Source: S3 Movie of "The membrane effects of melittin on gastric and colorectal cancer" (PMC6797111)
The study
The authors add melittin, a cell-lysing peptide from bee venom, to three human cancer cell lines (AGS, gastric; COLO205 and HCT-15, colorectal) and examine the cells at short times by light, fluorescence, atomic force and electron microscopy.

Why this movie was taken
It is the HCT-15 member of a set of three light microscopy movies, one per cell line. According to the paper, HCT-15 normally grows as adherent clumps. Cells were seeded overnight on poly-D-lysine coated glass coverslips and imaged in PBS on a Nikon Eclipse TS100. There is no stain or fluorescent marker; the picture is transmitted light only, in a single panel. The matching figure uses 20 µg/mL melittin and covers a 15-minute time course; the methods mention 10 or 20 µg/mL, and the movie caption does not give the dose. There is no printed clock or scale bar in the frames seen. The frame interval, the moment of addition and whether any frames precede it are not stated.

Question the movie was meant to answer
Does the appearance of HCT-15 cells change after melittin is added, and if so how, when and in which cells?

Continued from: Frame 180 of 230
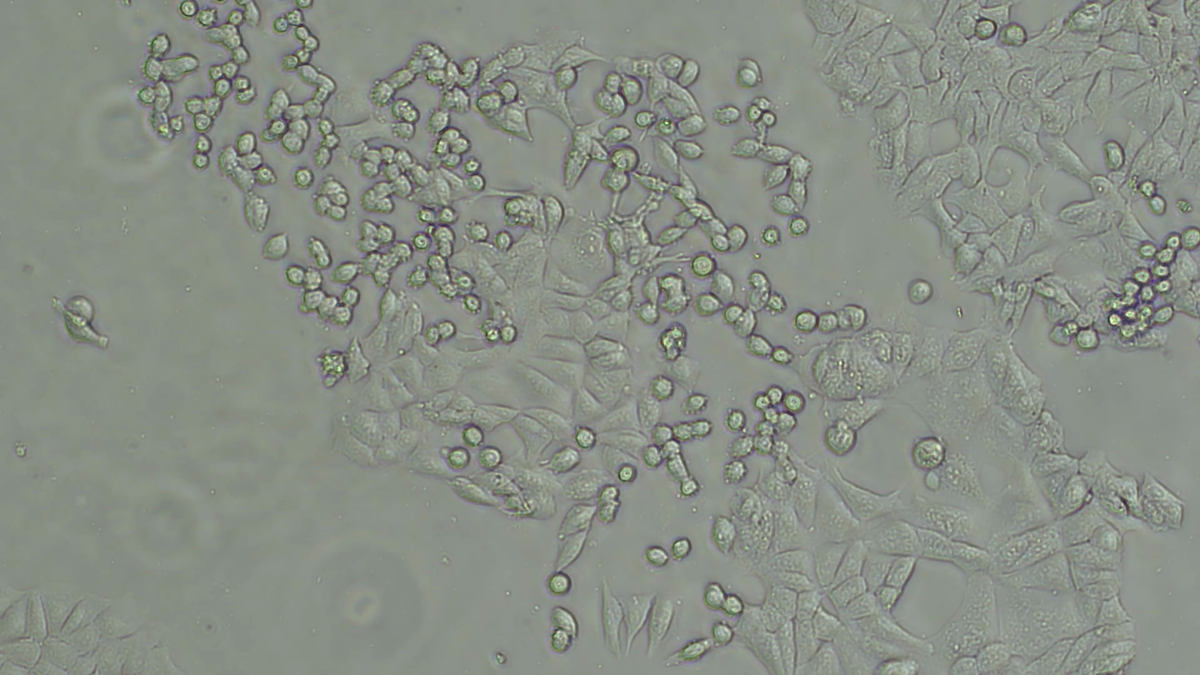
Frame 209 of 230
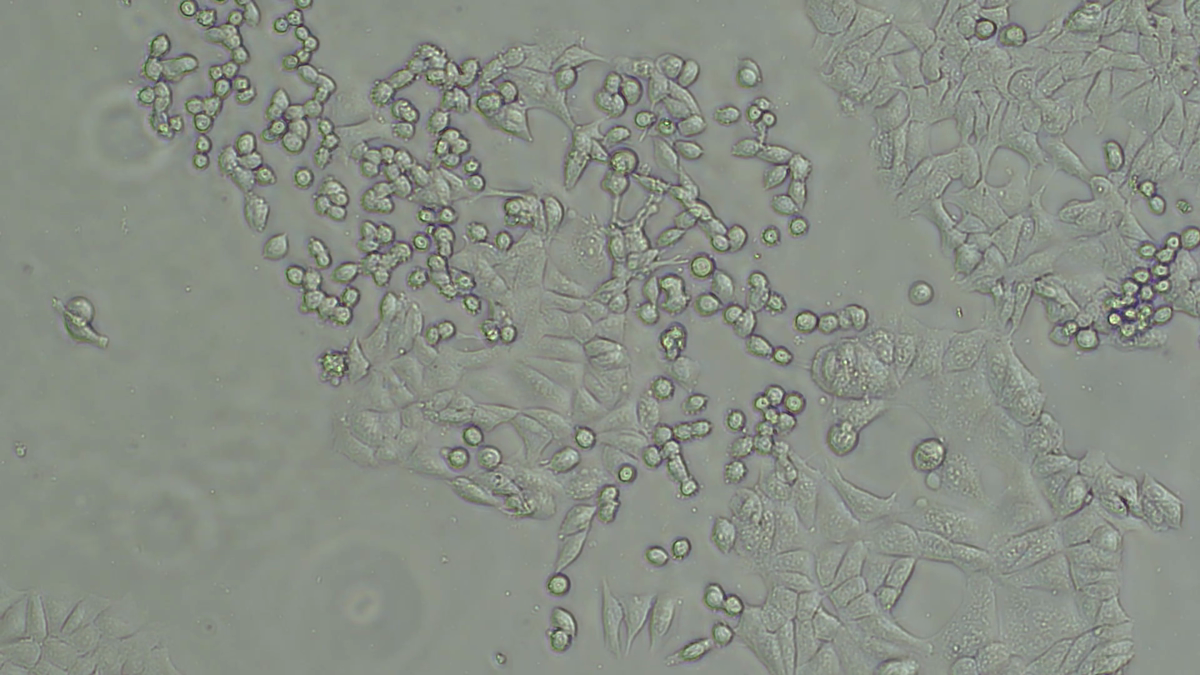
The domed group at the near end of the neighbouring island now contracts. Its thin margin withdraws by about half a rounded-cell diameter, leaving fine straight fibres on the glass and a pale crescent between the rim and the cell body, and structures inside the dome shift the same way. Those fibres are probably retraction fibres, still anchored where the edge once adhered. The group therefore gives up ground, and focus drift cannot explain that. Cortical contraction with weakening adhesion is the simplest account; loss of membrane integrity could trigger it but is not shown.

The second pale patch, at the edge of the spread cell below the first bleb, rounds into a small smooth bleb by about frame 200. Its position away from the dying cell makes it the better example of a bleb on a spread cell. The first bleb stays the same size and neither bursts nor retracts.

The cells beneath the beaded strand tighten into narrow strands with widened gaps, although their free edge barely moves. One rounded cell at the top of the tight group below the short chain becomes larger and paler. The flat cell with the visible nucleus stays in place.

Other rounded chains hold their sizes and most island cells stay attached, which does not show that their membranes are sealed or the cells alive.

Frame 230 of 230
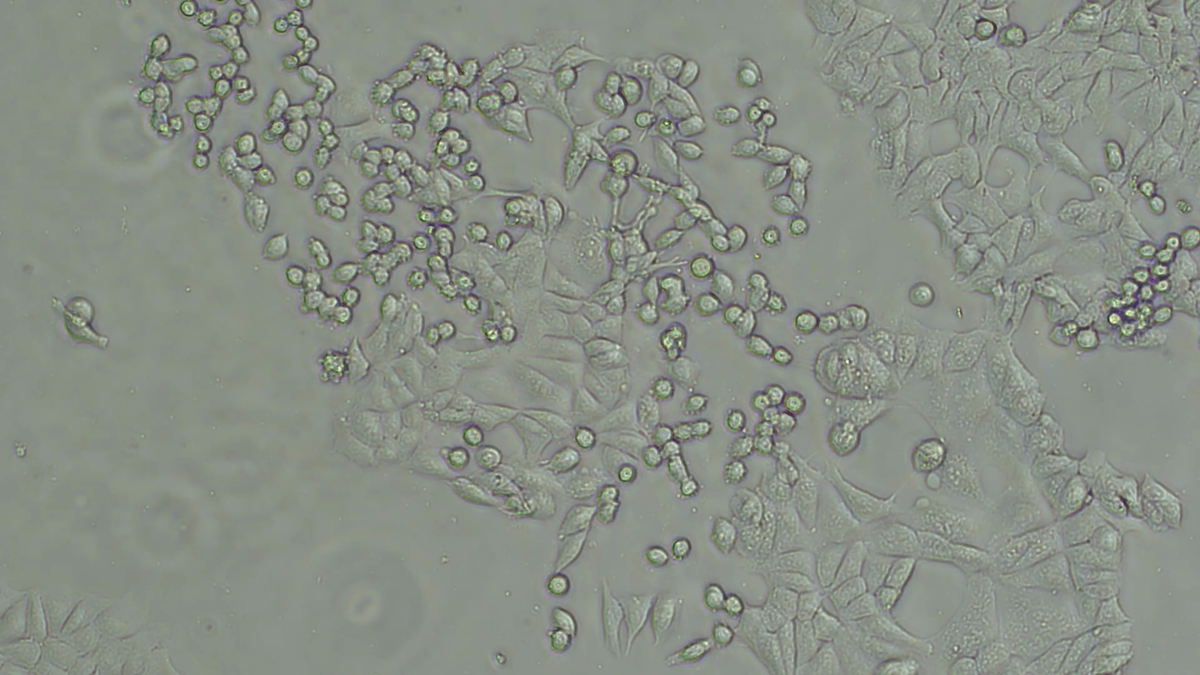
The HCT-15 cells end the recording with their slow contractions nearly spent. The domed group draws in only a little further, more slowly than before, and the crescent inside its rim sharpens as the edge thickens. The spread cells beneath the beaded strand hold their new, bunched shape, about one rounded-cell diameter back from where their free edge began.

The first pale bleb, below the dying cell, is unchanged, while the second one on the spread cell's edge grows slightly. The pale rounded cell in the trio at the central island's lower edge thins its rim further, but nothing bursts. A membrane that leaks solutes both ways can stop swelling once gradients are lost, so a stalled bleb or cell need not be a repaired one.

Over the whole movie the response is scattered: a few rounded cells swell or pale, a few spread cells retract and turn granular, and small blebs appear, while most chains and islands stay attached. Some of these cells looked healthy at the start, so prior damage does not explain everything. Melittin is a plausible cause, but without an untreated control, known dose or marked addition the movie cannot prove it. Retained shape argues against widespread bursting, but does not exclude leaky membranes or death.

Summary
HCT-15 cells rely on an intact plasma membrane to control volume, and on cortical actin, junctions and adhesions to hold shape. Melittin is known from other work to disrupt the bilayer, causing ion leakage and osmotic shock [PMC9147762]. Times here are frame numbers, since the interval is unknown.

Frames 1–4 show no change, but the first three are almost one image. A field-wide disturbance follows at frames 5–7, and a loose cell arrives at frame 6. That cell swells by about 15% in diameter by frame 64 and puts out a lobe, which it later takes back. Nuclei and granules become clearer in parts of the neighbouring island from about frame 35. A spread cell beneath the tight rounded cluster loses its tapered tip at frames 68–80. Cells beneath the beaded strand draw in from about frame 75, by one rounded-cell diameter in all, and the domed group follows from about frame 175. A pale bleb appears near frame 76 beside the dying cell and stalls by frame 151; a second is round by frame 200. Most cells stay attached, without mass bursting.

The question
Largely answered for appearance. Change is real but scattered and gradual. Loose or rounded cells respond singly by swelling and paling (newcomer, frames 24–64; one of the trio at the central island's edge, frames 160–176). Some spread cells retract, turn granular or carry blebs from frame 64 on. Most rounded chains keep their size and dark rims.

The AGS and COLO205 movies of the set show a similar disturbance at frames 4–7. AGS cells then bleb by frame 20 and nearly all carry large blebs by frame 93; many COLO205 cells have swollen and paled by frame 30. If the disturbance marks addition and the movies share dose and interval, HCT-15 responds later and much less. Neither is stated, and no movie is an untreated control, so melittin remains the likely cause, not a proven one. Intact shape does not prove intact membranes.

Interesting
1. Spread HCT-15 cells contract rather than balloon, in contrast to AGS. Membrane injury may trigger actomyosin contraction, but PBS, if it lacks calcium, could loosen junctions and adhesions by itself. Confidence high for the retraction, low for the cause. Test with melittin in buffer with and without calcium, a myosin inhibitor, and buffer-only controls.

2. The blebs start as angular pale patches, round up, then stall without bursting or retracting. Pressure may have balanced across a leaky membrane while the cortex was too weak to pull it back. The first may belong to the dying cell or the spread cell beneath it. Confidence high for persistence, low for mechanism. Test with labelled actin, a membrane dye and osmotic protectants of graded size.

3. Resistance to visible swelling differs between neighbours and between cell lines. Cholesterol could contribute, since depleting it increases melittin's toxicity in other work [PMC9147762]; tight packing could also limit exposed membrane. Silent leakage is possible too: red cells can lose haemoglobin to melittin at nearly constant volume [PMC5571175]. Confidence moderate for the difference, low for the reason. Test with propidium iodide, fluorescent melittin and cholesterol depletion in all three lines.

